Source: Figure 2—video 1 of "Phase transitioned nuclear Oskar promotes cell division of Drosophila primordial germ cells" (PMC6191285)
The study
The authors examine the physical properties and function of two kinds of germ granule in the early Drosophila embryo, those in the cytoplasm and those inside the nuclei of primordial germ cells (PGCs), using live imaging, photobleaching, cultured cells and mutants.

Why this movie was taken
It is a FRAP (fluorescence recovery after photobleaching) experiment on a nuclear germ granule in PGCs of a live embryo expressing Osk:GFP, a GFP-tagged Oskar protein that marks germ granules. Single channel, shown in grey; brighter means more Osk:GFP. According to the methods, one nuclear granule per embryo was bleached with a single strong 488 nm laser pulse, after five pre-bleach images, on a laser scanning confocal at room temperature, with one image per second. The printed clock reads 0 s in the first frame and 59 s in the last usable frame. No scale bar is shown, no label marks the bleached granule, and the exact embryo stage is not given for this movie.

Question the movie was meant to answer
After a nuclear granule is bleached, does its Osk:GFP signal change over the following seconds, and if so how fast and by how much?

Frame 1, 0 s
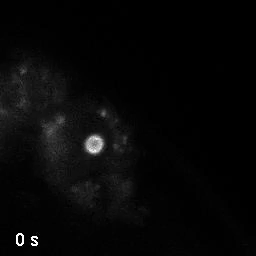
A primordial germ cell (PGC) of the early fly embryo is holding most of its visible Osk:GFP in one large nuclear germ granule. In other work, Oskar assembles germ plasm at the posterior pole of the oocyte, recruiting Vasa and other proteins along with maternal mRNAs. PGCs inherit this material as they bud off, and the short Oskar isoform, which can enter nuclei, also builds granules there. These granules have no membrane, so Oskar could in principle move between the granule and the nucleoplasm.

Here the granule is nearly circular and sharply bounded, as expected if surface tension rounds a condensed phase, though a stiff assembly could also be round. Its rim is somewhat brighter than its mottled centre, which may mean that Oskar is concentrated in a shell, as reported for hollow germ granules. The dark zone around it is probably nucleoplasm, where free Osk:GFP is scarce, and the faint patches and small spots beyond are probably cytoplasmic germ plasm.

The granule is still fully bright, so this is the pre-bleach state. Bleaching will destroy fluorescence without removing Oskar, so any recovery must come from unbleached Osk:GFP moving in from the nucleoplasm or, if part of the granule is spared, from within it.

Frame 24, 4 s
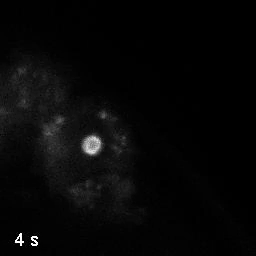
The nuclear granule is holding its Osk:GFP at a steady level, with no bleach yet: over four seconds it stays about as bright, as large and as round as at the start. This gives the baseline for recovery and shows that imaging alone is not visibly fading the signal. Steady brightness does not mean that Oskar is static, because equal entry and exit would look the same. Only the bleach can separate these.

The brighter rim and dimmer centre persist while the fine mottling changes from image to image. The rim is therefore probably real structure, which modestly supports a shell richer in Oskar, while most of the mottling is probably noise.

The granule also shifts by roughly a tenth of its diameter while the nearby cytoplasmic spots barely move, so it probably jostles within the nucleus or moves slightly with it. A shift this small does not indicate directed transport.

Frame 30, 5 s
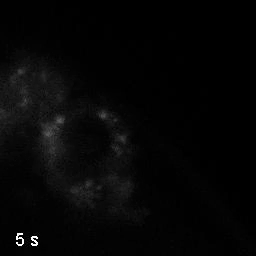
The bleach pulse has switched off the nuclear granule's Osk:GFP: within one second, after exactly five pre-bleach images, the granule falls from the brightest structure in the cell to the level of the nucleoplasm, about 4% of its former brightness. The granule itself is almost certainly still there, carrying dark Oskar. Had it dissolved, its Osk:GFP should have spread and brightened the nucleus, but the nucleoplasm instead drops to less than half its earlier level.

That loss reaches much of the nucleus, follows its outline better than a circle around the granule, and becomes much smaller in the cytoplasm. Much of the nucleoplasmic Osk:GFP was therefore probably bleached too, although the end of the granule's glare must account for part of the change. The cytoplasmic germ plasm keeps most of its signal, dimming slightly at some places close to the nucleus, so the pulse acted mainly on this nucleus.

No bright rim or sector is left in this plane, so any recovery will mainly report Oskar entering from outside it. With the nucleoplasmic pool both scarce and probably depleted, recovery could be small even if exchange is fast.

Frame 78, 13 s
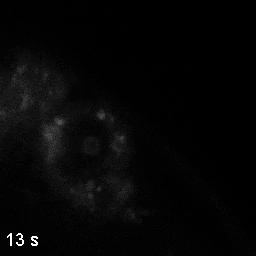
The bleached granule is regaining Osk:GFP within seconds, so at least part of its Oskar is probably mobile. Signal rises measurably in the first second after the pulse, a faint ring is clear by 9 s, and by 13 s the granule stands out from the nucleoplasm, with about 7% of the lost fluorescence restored. It returns as a round body of the same size in about the same place, which supports the earlier reading that the pulse darkened the granule without dissolving it.

The rim leads the centre. At 8 to 10 s it is about one and a half times as bright as the centre, compared with less than a fifth brighter before the bleach, and the difference is already narrowing by 13 s. A fixed shell richer in binding sites would have given the old proportion, so Oskar probably enters at the surface and reaches the interior later, or exchanges more slowly at interior sites.

The nucleoplasm stays dark, so the source is probably a dilute pool that the granule concentrates. Unbleached Oskar above or below this plane could contribute. GFP leaving a reversible dark state could add to the earliest rise, but would not by itself favour the rim.

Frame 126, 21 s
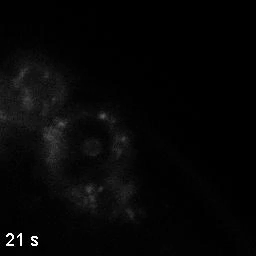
The bleached granule's recovery is slowing sharply. It regained about 7% of its lost Osk:GFP in the eight seconds after the pulse, but only about 1% more in the next eight, so at 21 s it stands out a little more clearly from the nucleoplasm yet is still far dimmer than before the bleach. A quick rise that slows this soon would fit a small mobile fraction of Oskar, or a scarce nuclear pool that has been largely used up.

The centre is catching up with the rim. The image-to-image mottling is mostly noise, but averaged over this interval the rim is about a quarter brighter than the centre, compared with about two fifths brighter at 8 to 13 s. Fluorescent Oskar is therefore probably reaching the interior, or interior sites are exchanging more slowly, which argues against binding at the surface alone.

The cytoplasmic germ plasm shifts and changes shape slightly without clearly dimming, probably as granules move through the focal plane, and the nucleoplasm does not visibly refill. Neither gives a sign that the cytoplasm is resupplying the nucleus on this timescale.

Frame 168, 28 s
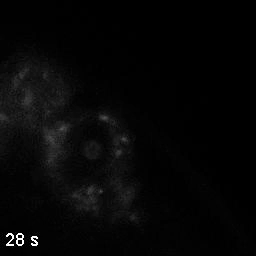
The granule holds the Osk:GFP it has regained but adds little more. Twenty-three seconds after the pulse it has recovered about 9% of what it lost, barely half a per cent more than at 21 s, and is still far below its pre-bleach level. That would fit either a small mobile fraction, with most dark Oskar still bound, or a nuclear pool too depleted to supply more, and this movie alone does not separate them.

A rim with a dimmer centre still shows in many images, but averaged over these seconds the rim is only about a sixth brighter than the centre, the same proportion as before the bleach. The interior has therefore probably caught up with the early lead of the rim. The Oskar that exchanges now has the granule's normal distribution, with a modestly richer shell, so it does not seem confined to the surface.

The granule shifts slightly in the same direction as much of the cytoplasmic germ plasm, so the cell itself may be drifting.

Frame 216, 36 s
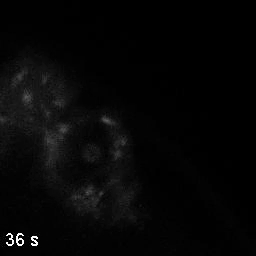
The nuclear granule has stayed near a plateau: 31 s after the pulse its Osk:GFP is only marginally brighter than at 28 s, at nearly a tenth of what it lost. Most of the visible return therefore came early, which strengthens the case for slowed recovery. A small mobile fraction and a depleted nuclear pool both remain possible. The nucleoplasm is no brighter than before, so the nucleus is not visibly being resupplied. The rim stays about a seventh brighter than the centre on average, close to the pre-bleach proportion, so the interior keeps its share of the Oskar that has returned.

The cytoplasmic germ plasm is less still. In the adjoining cell, probably another PGC, one granule brightens by about a fifth and sharpens, and a second becomes distinct by about 33 s, while a patch near the edge of that cell fades. Granules moving through the focal plane, or slight tissue drift, explain this better than new assembly. The bleached nuclear granule also shifts slightly, in the same direction as much of the germ plasm around it, supporting drift of the whole cell.

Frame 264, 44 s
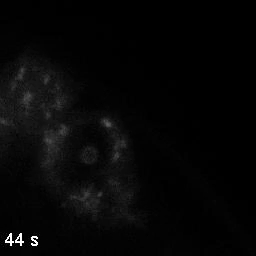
The nuclear granule still holds only about a tenth of the Osk:GFP it lost, now 39 s after the pulse. On average it is slightly brighter than in the preceding seconds, a gain of less than 1% of the original signal, so a slow residual exchange is probable, although a small change of focus could look the same. Most of the bleached Oskar has evidently not been replaced by fluorescent Oskar, either because it is tightly bound or because the nucleus has little left to supply.

The interior is now at least as full, relative to the rim, as it was before the bleach: the rim averages less than a tenth brighter than the centre, and the disc often looks even. Single images alternate because of noise, but the Oskar that returned is clearly not held only at the surface.

The granule shifts by a fraction of its diameter, roughly along with several germ plasm patches around its nucleus, while the main granule in the adjoining cell hardly moves. The bleached PGC is therefore probably shifting or turning slightly on its own, rather than drifting with the whole tissue.

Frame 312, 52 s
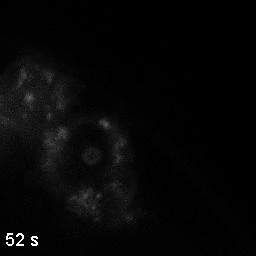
The nuclear granule adds no clear Osk:GFP over these eight seconds. At 47 s after the pulse it remains at about a tenth of what it lost. The small mobile pool seems to have exchanged early, while most bleached Oskar either stays bound or cannot be replaced from a depleted nucleus. The dimmer centre comes and goes between images, but on average the rim is about a sixth brighter than the centre, just as before the bleach, so the returned Oskar keeps the granule's normal distribution.

The granule shifts by roughly a tenth of its diameter, while the bright germ plasm patch at the nearby edge of the cytoplasm moves slightly the opposite way. A simple slide of the whole PGC cannot explain both. The cell may be turning, or the granule or nucleus may be moving relative to the cytoplasm.

The large germ plasm mass on one side of the nucleus is already made of several small granules at 44 s and keeps about the same total signal. Their changing sharpness is probably movement through focus, with no sign of new assembly.

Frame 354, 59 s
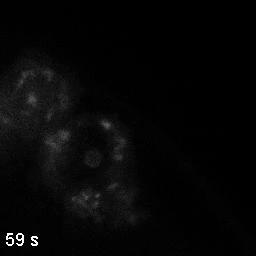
The nuclear granule ends the movie with its Osk:GFP only partly restored. At 54 s after the pulse it is about as bright as at 52 s, clearly above the nucleoplasm but with only about a tenth of its lost signal back. Oskar's visible return was therefore small, mostly early and followed by a plateau. A small mobile fraction within a largely bound assembly would explain this, but so would a nuclear pool depleted by the bleach. The main granule in the adjoining cell and the cytoplasmic germ plasm around the bleached nucleus keep most of their signal over these seconds, so fading from imaging is unlikely to be hiding a substantial recovery now.

The granule's interior looks fairly even from about 53 s, with a rim about a tenth brighter on average, close to the modest difference seen before the bleach. After the early lead of the rim, the returned Oskar has thus reached the interior as well, or been exchanged there.

The bleached granule, several surrounding germ plasm patches and the neighbour's main granule now shift slightly in the same direction. That favours tissue or sample drift in this interval over the cell turning on its own.

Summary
Primordial germ cells inherit germ plasm, and in other work Oskar also forms granules inside their nuclei (nuclear puncta of tagged Oskar, PMC10128949). Here, one PGC holds a large, round nuclear granule rich in Osk:GFP, which stays steady from 0 to 4 s while germ plasm patches surround the nucleus. At 5 s the pulse darkens the granule to the level of the nucleoplasm. The nucleoplasm itself falls to less than half, while the cytoplasmic germ plasm is mostly spared. Signal returns within the first second or two, rim first, as a faint ring by 9 s and a distinct round body by 13 s. The centre catches up by about 22–28 s. The granule gains little after that and is still dim at 59 s.

The granule therefore probably persisted as dark Oskar while some fluorescent Oskar entered from a dilute nuclear pool and reached the interior. Most bleached Oskar was not visibly replaced. It may be firmly bound, or the nucleus may have had too little unbleached Oskar left. The nucleoplasm barely brightens after the pulse and the cytoplasmic germ plasm shows no clear overall loss, so there is no sign that the cytoplasm resupplies the nucleus within a minute.

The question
Yes, the bleached granule regains Osk:GFP, but only slightly. It recovers about 10% of the lost signal, assuming the display is linear. Half of that return comes within about 4 to 5 s of the pulse and most of it by 13 s (about 7%). The later values creep up from about 8–9% at 21 s to 9% at 28 s and about 10% at 44, 52 and 59 s (compare 0, 5, 13, 28 and 59 s). The movie therefore answers "how fast and by how much" for this granule, but unknown display scaling, focus and possible recovery of GFP from a dark state limit the precision. One granule cannot separate bound Oskar from a depleted nuclear pool, and the dimming of the nucleoplasm makes depletion a serious possibility.

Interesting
1. The rim is less than a fifth brighter than the centre before the bleach (0–4 s), about one and a half times as bright at 8–10 s, and back to the original proportion from about 22 s. Oskar may enter at the surface and move inward over some ten to twenty seconds, or core sites may exchange more slowly than shell sites. I am fairly sure of the early lead of the rim, less sure of its cause. A companion movie of nuclear Oskar granules in cultured cells shows clearly hollow granules, one of which recovers as a ring, so a shell is plausible here too. Super-resolution imaging, and bleaching half a granule, would test for a shell and for internal mixing.

2. The bleached PGC's granule moves by about 0.7 of its diameter between 0 and 59 s, and the germ plasm around it by about 0.4 to 0.7 the same way, while the neighbour's main granule moves less and mostly in another direction. The PGC may be shifting or rolling against its neighbour. I am fairly sure of the relative movement, not of its cause. Membrane and nuclear markers in z-stacks would test it.

3. In the adjoining cell a compact granule brightens gradually from about 20 s, and by 44–59 s it is encircled by germ plasm patches. It may be a smaller nuclear granule coming into focus, suggesting that size varies between PGCs, but it could be cytoplasmic or sectioned off-centre. Confidence is low; a nuclear-envelope marker and volume measurements would decide.

